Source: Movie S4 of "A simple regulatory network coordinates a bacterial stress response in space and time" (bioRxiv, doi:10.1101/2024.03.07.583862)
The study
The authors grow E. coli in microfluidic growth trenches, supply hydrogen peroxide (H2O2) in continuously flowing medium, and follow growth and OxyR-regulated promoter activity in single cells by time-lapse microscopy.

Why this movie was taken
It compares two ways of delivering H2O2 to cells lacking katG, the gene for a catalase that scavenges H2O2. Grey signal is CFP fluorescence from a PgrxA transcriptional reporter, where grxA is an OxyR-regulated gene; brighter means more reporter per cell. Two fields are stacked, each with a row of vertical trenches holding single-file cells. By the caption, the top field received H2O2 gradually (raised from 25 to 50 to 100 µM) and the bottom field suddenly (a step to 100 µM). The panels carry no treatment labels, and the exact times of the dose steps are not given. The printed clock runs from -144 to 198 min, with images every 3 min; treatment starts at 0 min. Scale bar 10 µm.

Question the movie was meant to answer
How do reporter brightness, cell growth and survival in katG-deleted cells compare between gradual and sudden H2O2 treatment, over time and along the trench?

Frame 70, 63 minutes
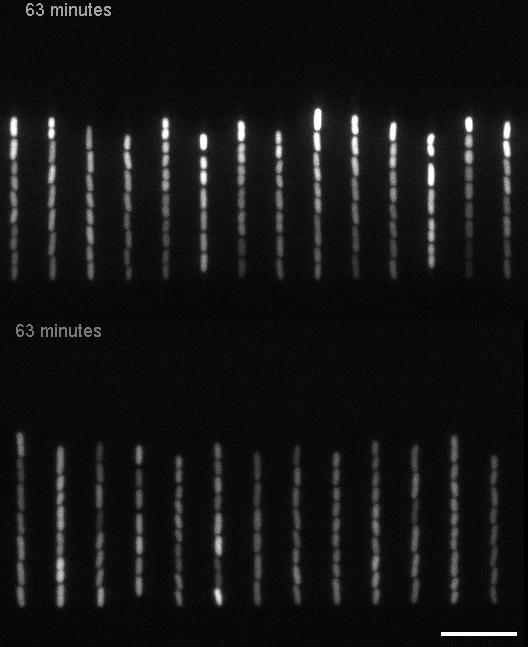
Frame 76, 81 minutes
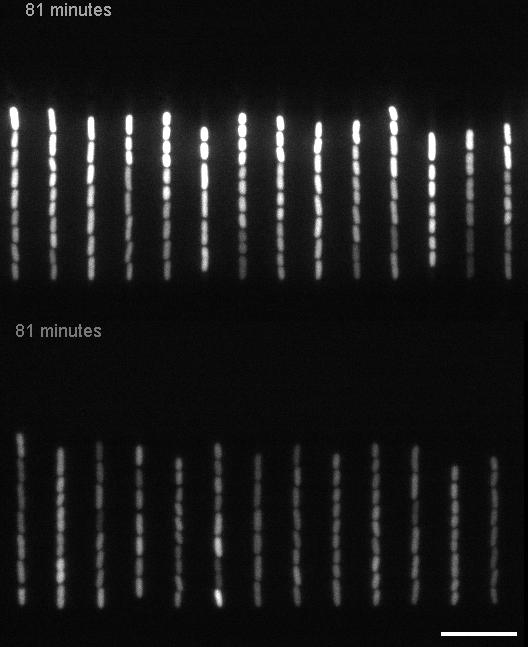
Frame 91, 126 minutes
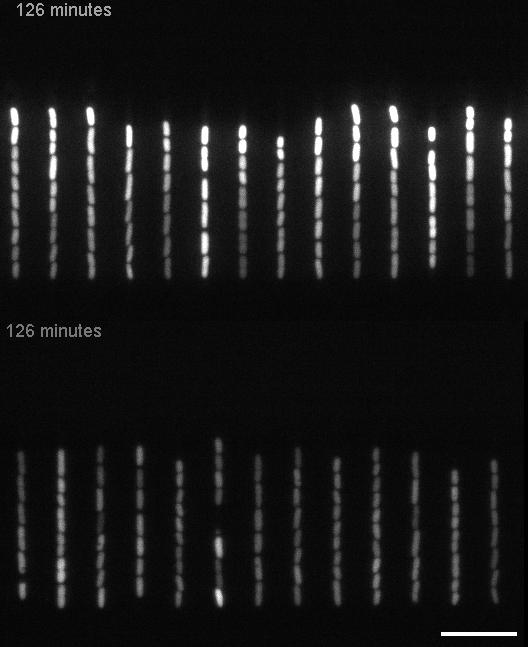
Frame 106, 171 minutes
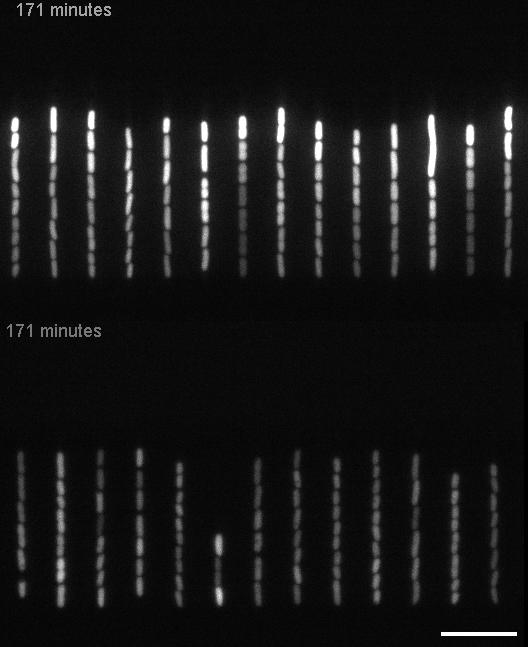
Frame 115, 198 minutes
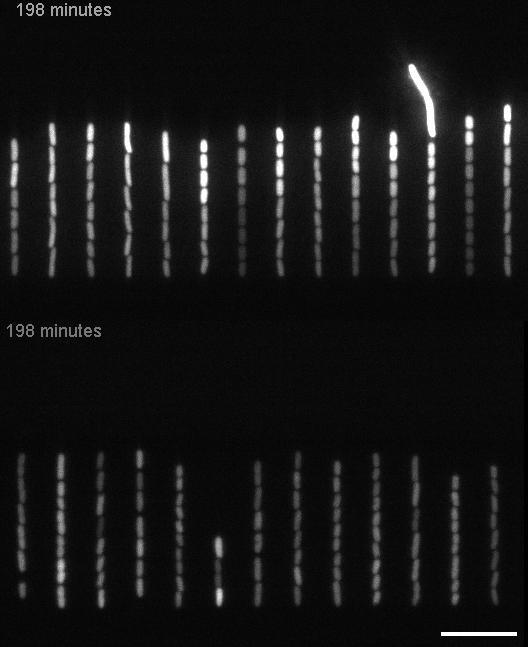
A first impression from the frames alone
A dim deep lineage seems to spread outward by growth, carrying a low PgrxA state with it. Seen: the seventh file has an abrupt bright-to-dim step between adjacent cells instead of a smooth gradient. By rough reading, the step lies about 6 µm from the closed end at 69 min, 8-9 µm at 99-108 min and 11-12 µm at 126 min. It therefore moves outward at about the doubling rate of growing cells. By 198 min nearly the whole file is dim, including a mouth dimmer than its neighbours'. The thirteenth file also keeps very dim deep cells. Inference: a few deep founder cells may pass on a low-response state, through high scavenger content, low OxyR activity or low reporter dosage. Pure position-dependent shielding predicts a step fixed in space, so this qualifies my earlier emphasis on position. The thirteenth file was among the brightest before treatment, which argues against a permanent reporter defect there.

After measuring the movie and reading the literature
Dim deep cell families keep a weaker response
In 2 of 14 trenches the descendants of one deep bacterium stayed about half as bright as the cells just outside them for over an hour and carried that border outward as they grew, yet they still brightened 7- to 12-fold on nearing the trench mouth, so ancestry scales the response while position still dominates it.

First, what could not be tested: nothing in this movie separates reporter dosage from scavenger content, and no second gradual katG-deletion movie exists. The cause of the two extreme trenches stays open.

The bright-to-dim step in trench 7 is real and sits on a cell boundary. I segmented all 14 upper trenches and tracked septa. The step follows one septum from 2.7 um above the closed end at 12 min to about 5.5 um at 69 min, 12 um at 126 min and 16 um at 144 min. Everything inside descends from the mother cell present when the first dose took effect. The ratio across it was near 1 just before treatment, 2.0 at 30 min and 2.3 at 84-90 min. Trench 13 has a similar boundary (1.8-2.2 for over an hour). At equal depth both trenches end at about half the brightness of the other twelve through most of the trench.

A direct test of ancestry against position was then run. At matched depth and time, boundaries between lineages separated for at least an hour carry larger outward steps than young boundaries in 14 of 14 trenches, and larger steps in dilution-corrected reporter gain in 13 of 14. This holds without trenches 7 and 13. So ancestry matters beyond position, and not only through leftover fluorescent protein.

The 'low state' wording is only partly supported. Inner cells brighten 7-fold in trench 7 and 12-fold in trench 13 as they move out; mouth cells end lowest in trench 7 (a short column) but ordinary in trench 13. The steps have one sign, outer brighter, and unsigned scatter grows little. That fits outer sisters seeing more peroxide and passing on part of the difference, better than random founder states or random plasmid partition as a general rule.

Repeats are limited. Lasting steps above 1.5 occur in 15 of 166 tracks here, 7 of 115 for chromosomal PgrxA-CFP in S5, 5 of 168 for PtrxC in S1, 1 of 171 for constitutive Prna1, and 0 of 84 for S6 CFP. Dosage remains possible in trench 7, whose outer side was slightly brighter 12-36 min before treatment; trench 13 showed the reverse. Pre-treatment signal does not significantly predict response over 14 trenches.

The source paper does not discuss it; Fig 5E shows one similar dim trench without comment. The same group already reported inherited PgrxA-CFP levels among sisters and cousins, overwritten near the mouth (PMC10935545). This is a vivid new instance in a katG deletion under stepped dosing.

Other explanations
(1) Low reporter dosage in these founders, about 0.3 as main cause in files 7 and 13. For: ratio is similar at both dose rises; same-lab PgrxA-SCFP3A strains use low-copy plasmids, though the form in the katG deletion is not stated in passages read; plasmid PtrxC files dim before treatment stay dim in S1 (rho 0.88 early, 0.79 late, n=15). File 7's outer side was already slightly brighter at -36 to -12 min (1.05-1.6, signal only 5-10 counts). Against: ratio about 1 at -6 to 6 min; file 13's inner side was the brighter one (ratio 0.82-1.0) before treatment; random partition predicts both signs, while steps are outward; chromosomal CFP in S5 shows such steps (7/115), though S6 CFP does not (0/84).
(2) Inherited scavenger or redox state, about 0.3. For: file 13 had the highest deep signal just before treatment (12.1) and the weakest response. Against: over 14 files pre-treatment signal does not predict response (rho -0.38, p 0.19 at best; -0.63, p 0.03 only after dropping files 6 and 12).
(3) Shielding by outer cells, about 0.3 as contributor. Extra-bright outer cells with dim inner ones are not seen: inner and outer correlate positively across files after 81 min (rho 0.62-0.72), but shared trench effects could hide shielding.
(4) Old CFP diluted by growth only: rejected; gain itself differs and file 7 grows at the slow end, file 13 mid-range.
(5) Fixed-position shielding only: rejected; step moves with a boundary, and equal-depth brightness differs twofold.
(6) Focus, splice or saturation: rejected for the unsaturated inner side; clipping lowers ratios near the mouth.

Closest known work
PMC10935545 (opened; same lab, wild type, PgrxA-CFP, same type of device): CFP is stable and diluted by growth; outer sister diverges upward; sisters correlate more than cousins and cousins more than unrelated cells; memory is overwritten where barrier cells are few. That covers the phenomenon. Left as new: a katG deletion under stepped dose, single-founder boundaries followed across two dose rises, and dilution-corrected gain differing across old boundaries at equal depth. PMC9827559 (opened): katG-deleted cells stop growing at 100 uM; PgrxA-SCFP3A on low-copy plasmid; no lineage steps in passages read. PMC3527273 (opened): sister sublineages inherit different heat-shock reporter induction under streptomycin; same kind, other stress.

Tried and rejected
Not runnable here: the constitutive mKate2 channel of these cells, a plasmid marker, tagged AhpC, a second gradual katG-deletion movie. Against my reading: S6 chromosomal CFP 0/84; unsigned residual steps scarcely larger at old boundaries (5 of 14 files); basal-response anticorrelation not significant; file 13 mouth cells ordinary; file 13's deepest-segment gain is mid-range at 96-120 min (0.90). Failed or dropped: a check (lookup error, rerun as 22), a check (rerun as 38); two-channel step comparison in a check (conflicting signs, doubtful registration, no positive control); S1 PhemH baseline correlations (alignment failed in 3 trenches). Searches 20, 30, 31, 35 gave nothing closer.

